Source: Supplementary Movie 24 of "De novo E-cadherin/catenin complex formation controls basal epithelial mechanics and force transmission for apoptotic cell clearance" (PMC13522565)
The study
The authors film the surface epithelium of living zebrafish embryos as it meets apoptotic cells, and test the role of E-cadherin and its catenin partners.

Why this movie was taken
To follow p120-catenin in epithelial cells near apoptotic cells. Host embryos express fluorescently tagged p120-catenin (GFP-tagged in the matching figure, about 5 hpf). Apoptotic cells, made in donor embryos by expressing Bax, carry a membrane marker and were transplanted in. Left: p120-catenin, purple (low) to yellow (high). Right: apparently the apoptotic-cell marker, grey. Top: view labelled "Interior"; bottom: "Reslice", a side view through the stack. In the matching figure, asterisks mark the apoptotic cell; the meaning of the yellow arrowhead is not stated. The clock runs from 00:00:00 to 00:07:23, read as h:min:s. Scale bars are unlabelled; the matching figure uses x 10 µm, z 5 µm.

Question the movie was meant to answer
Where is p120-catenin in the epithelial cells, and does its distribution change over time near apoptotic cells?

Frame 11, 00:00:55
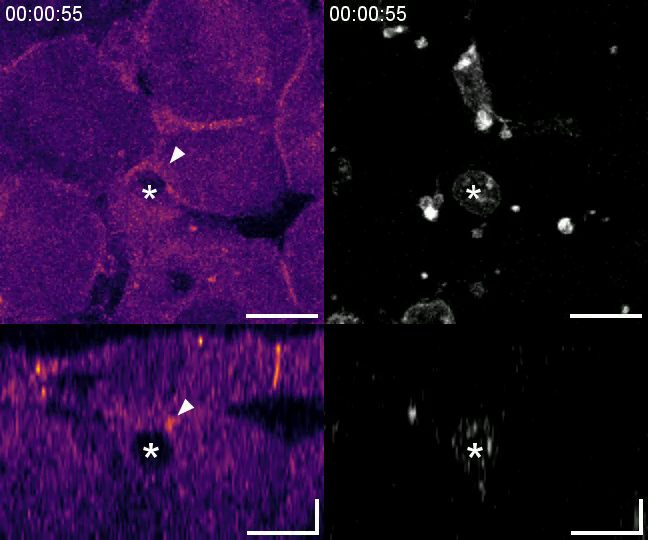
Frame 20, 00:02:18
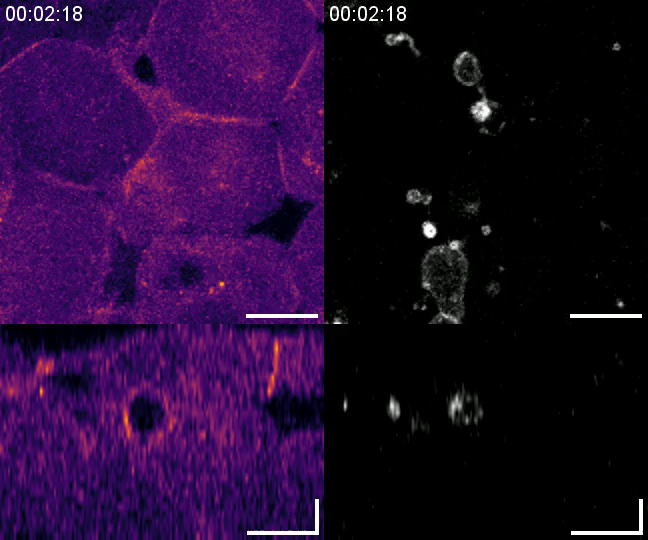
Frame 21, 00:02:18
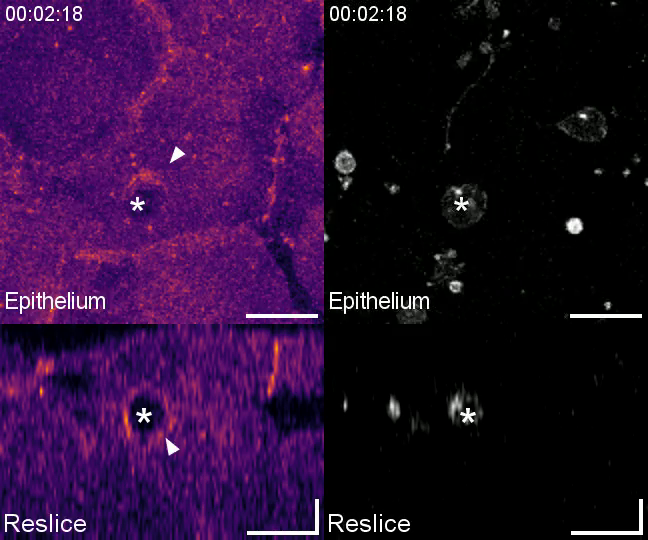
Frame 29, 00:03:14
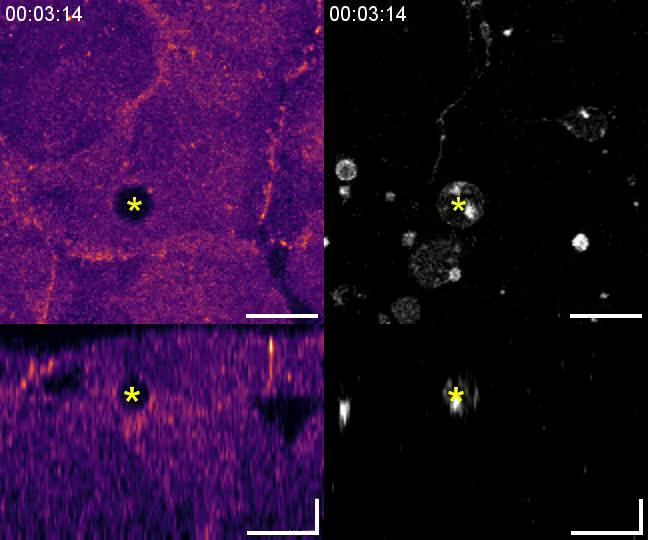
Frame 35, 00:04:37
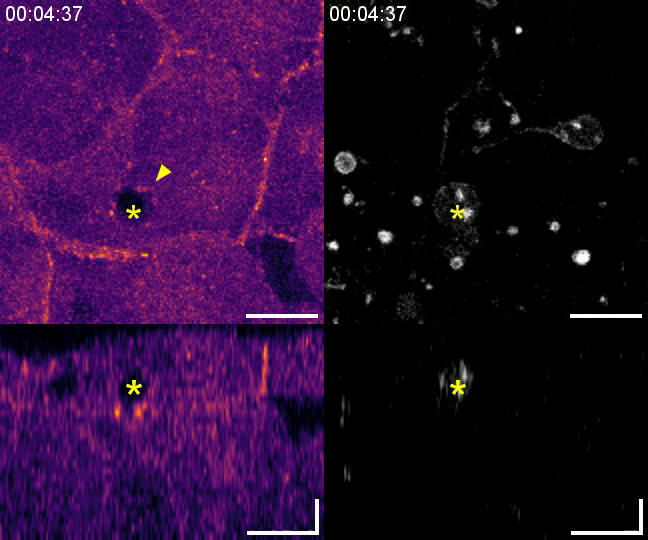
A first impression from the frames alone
P120 comes to the target in two forms: a broad rim, near-complete loss, then mobile clusters. Frames: an arc forms by 55 s and a rim by 110-138 s. It fades at 166 s and is almost gone at 194 s. Discrete clusters return from 249-277 s and rearrange between successive 28 s time points up to 443 s, while a lateral junction in the same stack keeps its p120. The authors' marks change style at about the loss, which may mean they see two stages (cup, then phagosome), but this is not stated. Inference: the rim may be cup adhesion and the clusters a separate catenin pool on a nearly closed or closed phagosome. A simple cup model predicts one rise and fall, so the return is unexplained. Depth changes confound single planes, but the early loss shows in both views.

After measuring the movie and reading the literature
Adhesion protein later forms spots on swallowed corpse
In one filmed event, a fish skin cell swallowing a dying cell fragment first coats it smoothly with the adhesion protein p120-catenin and minutes later shows a few bright shifting spots around it, but whether the protein truly leaves and returns is not settled because the fragment moves through the viewing plane.

First, what could not be tested. There is one p120 uptake event, no second p120 movie, no full volume and no sealing marker, and Fig. 7A and 7B could not be opened. So the cause, and whether p120 truly leaves and returns, remain open.

What is seen, in 1 of 1 event: an epithelial cell of the zebrafish embryo swallows a small apoptotic body. p120-catenin forms a smooth rim, 5.2 standard deviations above control rings in the side view at 110 s and 4.4 at 138 s; the top view agrees at 110 s. The rim then falls. In the top view it is at cytoplasm level by 194 s, but the side view still has signal at the sides and base, and is at background all round at only one time point, 221 s. From 332 s bright spots lie around the body, above the 99th percentile of controls in 5 of 5 time points. The side view shows basal spots already at 277 s. Junctions keep their p120 and bright marker elsewhere does not leak into the p120 channel.

What speaks against a true return: in the cluster phase the mean rim is not clearly raised (3-17% of control rings are as high), and the side view at 332 s does not confirm the spots. What changes clearly is the form, smooth to spotted. The body also rises about 2.5 µm, close to its own radius, between the low point and the first strong clusters. If the displayed plane is still, it cuts the equator at the low point and the basal side later, so basal patches would seem to return. Finally, the marked object grows and becomes irregular just as the spots brighten, so a second fragment may be arriving, and similar spots occur elsewhere in the field, so they may be vesicles.

Related proteins give mixed support, 1 of 2. The alpha-catenin phagosome has a smooth rim and then a brighter patch, 0.90 of junction level at 8:35 against 0.44-0.60 before, though its ring already had peaks above controls. beta-catenin fades as a smooth ring.

The paper already reports p120 enriched at the cup and detected on newly formed phagosomes, and its movie marks the late spots with yellow arrowheads. Companion captions define the yellow asterisk as the engulfed phagosome. The two places are therefore the authors' finding; only the change of form and the dip are left, and Fig. 7 may show them. A separate catenin pool is not needed: residual p120 gathered in patches fits as well.

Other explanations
1) Depth only: patches sat on the basal pole all along and rose into view. For: 2.5 µm rise, basal spots at 277 s, lingering base and side signal at 194 s. Against: the reslice base shows haze, not spots, before 277 s; but the reslice is one line and the body drifts off it, so it is nearly blind after 332 s. About 25%.
2) A second apoptotic object arrives: marker area grows from about 1,700 px (305 s) to 2,500-3,400 px (332-443 s), becomes irregular and overlies the junction just as clusters brighten; they could mark a new contact or fusion site. Against: patches lie mainly on the north rim, the extra body to the south. About 15%.
3) p120-bearing vesicles near the phagosome, not its membrane: 29-56 spots per frame occur elsewhere, junctional ones included, top values 140-225. Not excluded. About 14%.
4) Bleed-through, gain or bleaching: argued against by checks. About 1%.

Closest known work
Nearest opened paper: PMC13522565 (the source). Same: p120 enriched at the cup, then detected on the new phagosome. Left as possibly new: the change from smooth rim to spots and the dip between, not stated in the passages read, but possibly visible in Fig. 7A/B. Its alpha-catenin movie: smooth rim, then a brighter patch at 8:35 (0.90 of junction level; 0.44-0.60 before; 0.36 at the last unmarked time). Not opened, abstracts only: PMC4648412 (alpha-catenin and cadherins in cell-in-cell formation) and PMC5380344 (RhoA pulse at the cup just before ingestion); neither abstract opening mentions p120 on phagosomes. A search for p120-catenin and phagosome returned nothing on the point.

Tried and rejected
Bleed-through, bleaching, gain and saturation as causes. Joining top views across the plane switch at 138 s. Reslice after 332 s (body off the line). First ring tracker on alpha- and beta-catenin was unstable, replaced by; there the alpha-catenin ring peak is above the control 95th percentile at 7 of 8 times, so only the size of the 8:35 peak is distinctive, and beta-catenin peaks exceed theirs at some early times too. E-cadherin movie: no rim resolvable by eye at 1.5 min sampling.

